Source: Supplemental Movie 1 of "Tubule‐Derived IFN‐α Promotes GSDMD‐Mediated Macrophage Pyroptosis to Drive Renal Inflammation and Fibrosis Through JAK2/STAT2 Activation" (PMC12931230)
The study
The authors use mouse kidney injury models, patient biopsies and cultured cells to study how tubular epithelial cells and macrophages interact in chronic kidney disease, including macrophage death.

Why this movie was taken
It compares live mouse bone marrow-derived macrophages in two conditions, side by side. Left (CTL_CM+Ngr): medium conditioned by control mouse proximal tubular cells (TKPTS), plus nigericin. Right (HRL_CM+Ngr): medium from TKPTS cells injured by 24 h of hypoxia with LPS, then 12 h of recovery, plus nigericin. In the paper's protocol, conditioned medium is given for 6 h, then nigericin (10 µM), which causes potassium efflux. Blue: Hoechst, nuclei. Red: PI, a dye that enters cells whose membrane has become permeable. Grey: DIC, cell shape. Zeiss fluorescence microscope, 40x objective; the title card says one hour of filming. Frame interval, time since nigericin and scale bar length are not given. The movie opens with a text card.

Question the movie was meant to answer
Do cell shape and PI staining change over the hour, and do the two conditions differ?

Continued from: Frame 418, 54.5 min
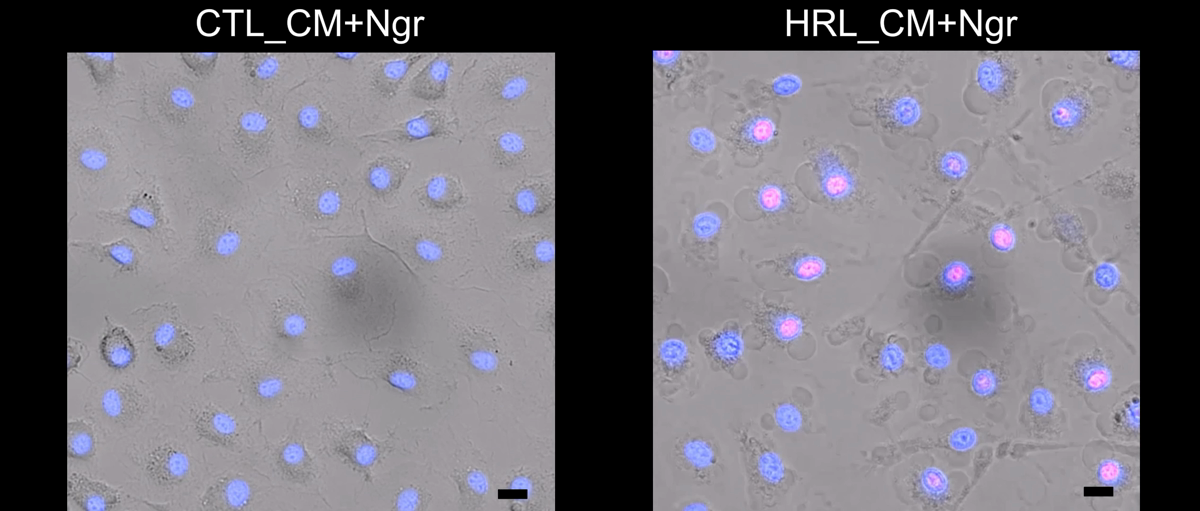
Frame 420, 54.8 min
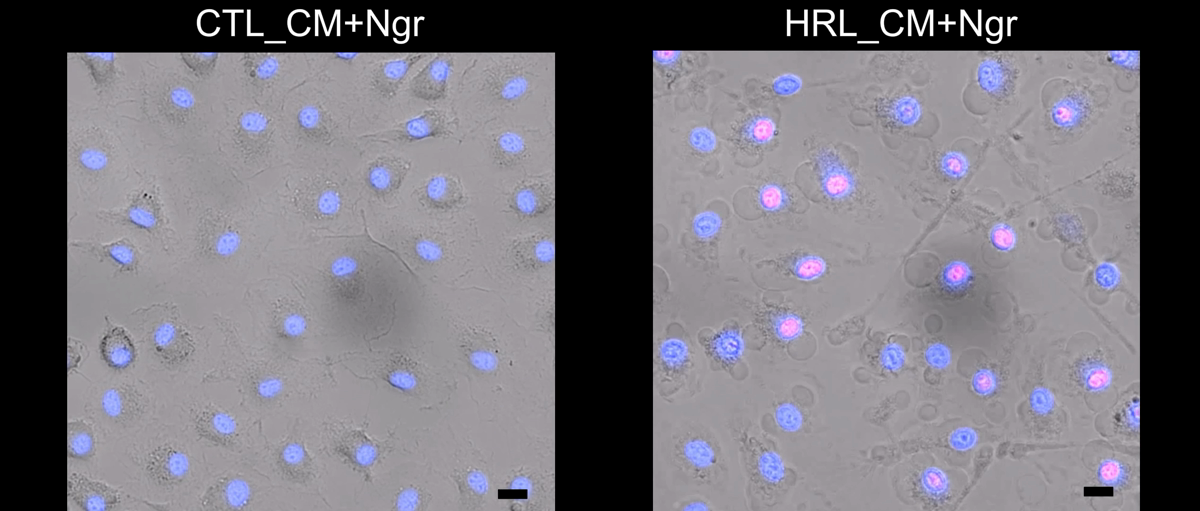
Macrophages in injured-tubule medium continue to lose membrane integrity, with the cell cut by the right edge now clearly PI-positive, the fifteenth of 32. One of the ballooned cells near the top, which had been swollen but sealed to the dye, shows faint signal in the middle of its round nucleus. If this lasts, it would be the sixteenth and would repeat the order of swelling before dye entry. Traces also appear in a nucleus at the upper-right corner and in one toward the lower left, barely above background, so both need confirmation.

The cell above the shaded centre shows stronger nuclear spots, as expected if PI keeps leaking in through a limited number of pores or small tears. Most of the weaker PI signals and many bulge outlines sharpen together at this frame, however. Much of the gain probably comes from video compression, so these onsets may really have occurred during the preceding minute.

Bulges keep their size and nuclei stay anchored, without visible collapse. CTL_CM macrophages remain spread and PI-negative.

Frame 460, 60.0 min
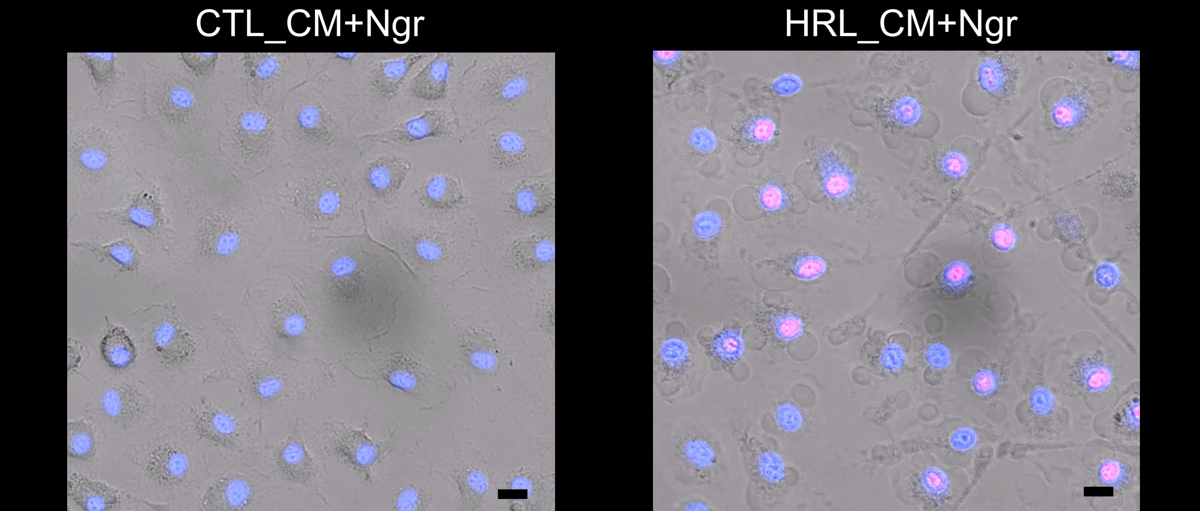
Membrane failure in macrophages conditioned by injured tubules continues to the end of the hour and now involves 19 of 32 nuclei, two of them faintly. The ballooned cell near the top keeps its faint central PI, confirming that onset. The lower-left cell fills gradually with nuclear spots, and the upper-right corner nucleus stays weakly positive. The other ballooned cell near the top joins by about 58 min, more than twenty minutes after its bulge formed.

Bulges persist as PI strengthens, and nuclei neither fragment nor shrink. HRL_CM nuclei instead end about 14% larger in area than at the start, including those that still exclude PI, while CTL_CM nuclei end about 5% smaller. Nuclear swelling therefore does not require dye entry. Hoechst haze also spreads into the granular cytoplasm of some swollen cells, perhaps because nucleic acids there become more accessible. Thirteen HRL_CM nuclei, some in ballooned cells, still exclude PI, perhaps through weaker priming or better repair.

CTL_CM macrophages stay spread and PI-negative throughout. In these fields, swelling and permeability therefore depend on injured-tubule conditioning combined with nigericin. This fits primed, pyroptosis-like death, but carried-over LPS, conditioning without nigericin, and gasdermin D or caspase-1 dependence remain untested here.

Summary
Macrophages usually need two steps for inflammasome-driven lytic death: priming, then a trigger such as nigericin-driven potassium efflux. Here the cells received medium from healthy or injured tubular cells, then nigericin. At first both groups stayed spread and closed to PI, though control-medium cells kept remodelling their margins while injured-tubule-medium cells were almost still. The first swelling appeared in one injured-tubule-medium cell at about 17 to 20 min, and by about 23 min several had clear bulges beside anchored granular cytoplasm, probably by water entry. The first admitted PI by about 31 min, and others followed at scattered times: five by 39 min, ten by 48 min, fourteen by 53 min and 19 of 32 by 60 min. Swelling preceded PI by roughly 8 to 24 min in the cells that could be followed, but its size did not predict dye entry. PI filled nuclei gradually, without fragmentation or visible collapse, and nuclei enlarged. Macrophages in control medium stayed flat and PI-negative throughout. The sequence fits primed, gasdermin D-type death, but no inflammasome component was labelled. Times come from frame number and include about 8 min of text card, so time since nigericin is unknown and true intervals may be somewhat longer.

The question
Yes, for these two fields. Macrophages in injured-tubule medium changed shape and took up PI within the hour (19 of 32 nuclei), while those in control medium did neither (0 of 40). The 14.9 min frame gives the unswollen, PI-negative baseline; 39.2 min shows bulging and five positive cells; 53.3 and 60.0 min show the gap widening. The movie answers the visible comparison clearly, but the cause only partly. It has one field per condition, no injured-tubule medium without nigericin, and no inhibitor or knockout. Carried-over LPS could prime the cells, and neither pyroptosis nor a particular tubular factor is proved.

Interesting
1. The delay from swelling to PI varied about threefold between cells. The first to admit PI took about eight minutes, the first to swell about fifteen, and some ballooned cells more than twenty. Membrane repair or few pores could delay dye entry. The spread is clear, its cause a guess. Blocking ESCRT-III repair, or imaging gasdermin D with dyes of several sizes, would test it.

2. Permeable macrophages kept smooth bulges for up to nearly half an hour, and at least one bulge kept growing after PI entered. In macrophages triggered through other inflammasomes, cells contract after lysis [PMC6294780], whereas those lacking NINJ1 or given glycine stay ballooned [PMC9754625]. Pores may precede full rupture here, or a ruptured membrane may hold its shape. I am fairly sure of the persistence. LDH release, large dextran entry and NINJ1-deficient cells would separate these.

3. Macrophage nuclei in injured-tubule medium were already rounder and about a third larger in area in the first cell image, then grew about 14% more, even where PI stayed out, while control nuclei shrank by about 5%. Published pyroptotic nuclei instead round up and condense at rupture [PMC6294780], so these cells may not have ruptured fully. The initial difference could mark activation by tubular factors, or field choice. I am fairly sure of the sizes, unsure of their meaning. Measuring nuclei blind across many fields before nigericin, with LPS-neutralized medium and NLRP3 and pro-IL-1β staining, would test it.

